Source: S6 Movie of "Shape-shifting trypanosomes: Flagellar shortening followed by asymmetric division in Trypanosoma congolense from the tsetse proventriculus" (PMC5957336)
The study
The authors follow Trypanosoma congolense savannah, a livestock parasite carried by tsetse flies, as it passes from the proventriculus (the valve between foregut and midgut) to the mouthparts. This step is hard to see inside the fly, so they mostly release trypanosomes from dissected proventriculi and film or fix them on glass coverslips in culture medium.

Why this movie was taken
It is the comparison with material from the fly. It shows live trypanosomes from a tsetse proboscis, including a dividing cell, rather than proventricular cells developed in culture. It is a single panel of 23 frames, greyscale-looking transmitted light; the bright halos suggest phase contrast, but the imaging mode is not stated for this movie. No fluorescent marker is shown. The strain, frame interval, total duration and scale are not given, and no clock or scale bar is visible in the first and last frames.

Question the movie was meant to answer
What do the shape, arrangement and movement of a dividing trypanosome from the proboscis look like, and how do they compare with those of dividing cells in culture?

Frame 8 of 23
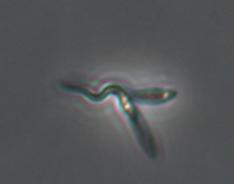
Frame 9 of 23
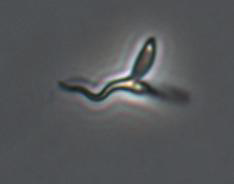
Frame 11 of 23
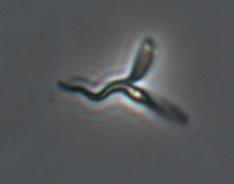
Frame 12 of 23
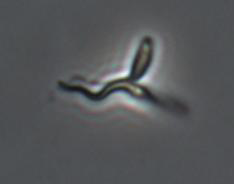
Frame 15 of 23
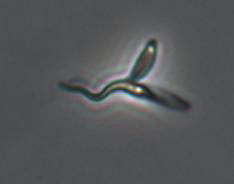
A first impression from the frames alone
Mechanical coupling between the two cells seems to be lost: they swing together early but move independently after the hairpin. Frames: from 8 to 9 both bodies turn the same way through a large angle. From 17 to 20 the longer body swings through more than a right angle and back, while the shorter body's free end and heading hardly change. By 21-23 a pale gap runs between the shorter cell's tail and the arch. Known: in T. brucei, flagellar motility helps daughters separate. Inference: the forceful fold may have peeled apart a side-by-side contact, so this could be a late step of separation driven by movement rather than beating alone. Alternatively, the cells were never joined there and the early joint swing was coincidence or contact.

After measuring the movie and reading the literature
Gap opens beside a tethered daughter trypanosome
In the one pair filmed, a pale gap appears beside the small cell's thin tail when the longer parasite folds, but the film cannot show that a mechanical link broke, because the two cells hardly moved together before the fold either.

The tests needed to show that a link broke either came out inconclusive or cannot be run. The movie has one pair, one fold, no clock and no continuity marker.

A small trypanosome from the tsetse proboscis sits against the middle of a longer one. The first reader saw joint swinging early and independent movement after a fold. The individual movements are real, but of five large steps before the fold only one (8-9) is a large joint swing, and it coincides with a focus step; another is opposite and three are almost one-sided. Step correlation is 0.42 before, -0.07 without 8-9, and 0.29 after. With digitising error included, the difference could be anything from -0.49 to 0.87. No loss of coupling is shown, nor is it excluded.

The gap is better founded. A path darker than background links the cells in 17 of 17 frames before the fold and 0 of 6 after. Frames 14-17 match the later focus and remain joined; added blur could explain frame 20 but not the other five. The tail stays nearly still while the longer cell's arch settles further left. I infer that the arch withdrew from a tail lying along it. Phase halo could hide a remaining flagellum.

Two results limit this reading. Dark continuity does not return before the film ends, and in frame 20 the longer cell is posed much as in frame 8 but the contact differs. My first control also failed: the S3 pair that touches and parts repeatedly consists of two neighbours already present before division. It shows that apparent contact need not mean connection, which favours already separate cells as much as a tether. In S5, a true mother-daughter pair, an apparent gap at 130-133 is followed by contact, but the daughter is out of focus there; at other steps both cells appear to turn together.

The paper supplies the ordinary setting: a daughter tethered by its flagellum, cells remaining adjacent after abscission, and vigorous movement presumed to break the link; Fig 9J shows such a late pair. Force from beating is established for T. brucei. Only the gap at the fold in S6 is undescribed.

My reading: pose change uncovering a still tail (about 60%), peeling by the fold (20%), already separate cells (15%), optics alone (5%). Cause and continuity are untested, and nothing here extends beyond this pair.

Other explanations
(a) The fold peeled off a remaining side-by-side contact: about 20%. For: dark path 17/17 before, 0/6 after, with matched focus in 14-17. Against: no measurable change in coupling, near contact at frame 20, one event, no clock.
(b) Abscission was already complete, and these are adjacent, separately anchored cells: about 15%. For: still tail during swings above 120 deg; S3 neighbours touch and part in the same way; the paper says cells remain adjacent after abscission. Against: no continuity test, and the paper presents this as a dividing cell.
(c) Focus or halo alone: about 5%. For: blur can reproduce frame 20's value. Against: the other 5 later frames exceed every blurred value.
The best explanation and (b) differ only in whether a tether persists, which this movie cannot decide.

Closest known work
Nearest: PMC5957336 (source, opened): same tethered configuration and the same idea that movement breaks the link. Left over: only the unreported detail that in S6 a gap appears when the mother folds (n=1).
PMC1579245 (opened): T. brucei; states that flagellar beating supplies the force for final separation and that agitation rescues paralysed mutants, citing earlier work; free-swimming cells.
PMC4159584 (opened): T. brucei cytokinesis with live video of the cytoplasmic bridge and twisting daughters; unattached cells.
PMC8797261 (opened): T. brucei long-term imaging; cells need to rotate to complete cytokinesis.
PMC5039179 (opened): T. vivax division in mouthparts; passages read do not treat pair mechanics.
PMC6771564, PMC10919850: search results only, not opened.

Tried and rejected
Tests the claim needs: (1) drop in angle coupling: run, inconclusive, no drop detected. (2) Gap beyond focus change: run, passed for 5 of 6 later frames. (3) Gap stays open: 6 frames only, near contact at 20. (4) Membrane or cytosol continuity, many pairs, motility inhibition, full-rate clock: cannot be run here.
Rejected: S3 as mother-daughter control, because the pair are neighbours. Component counting in S3, confounded by refractile ends. Join threshold in S3, above background in 73 of 74 frames including apparent contacts, so this measure was not validated there. Contrast enhancement for a continuing flagellum, faint lines not separable from halo. Literature searches found no report of this event.

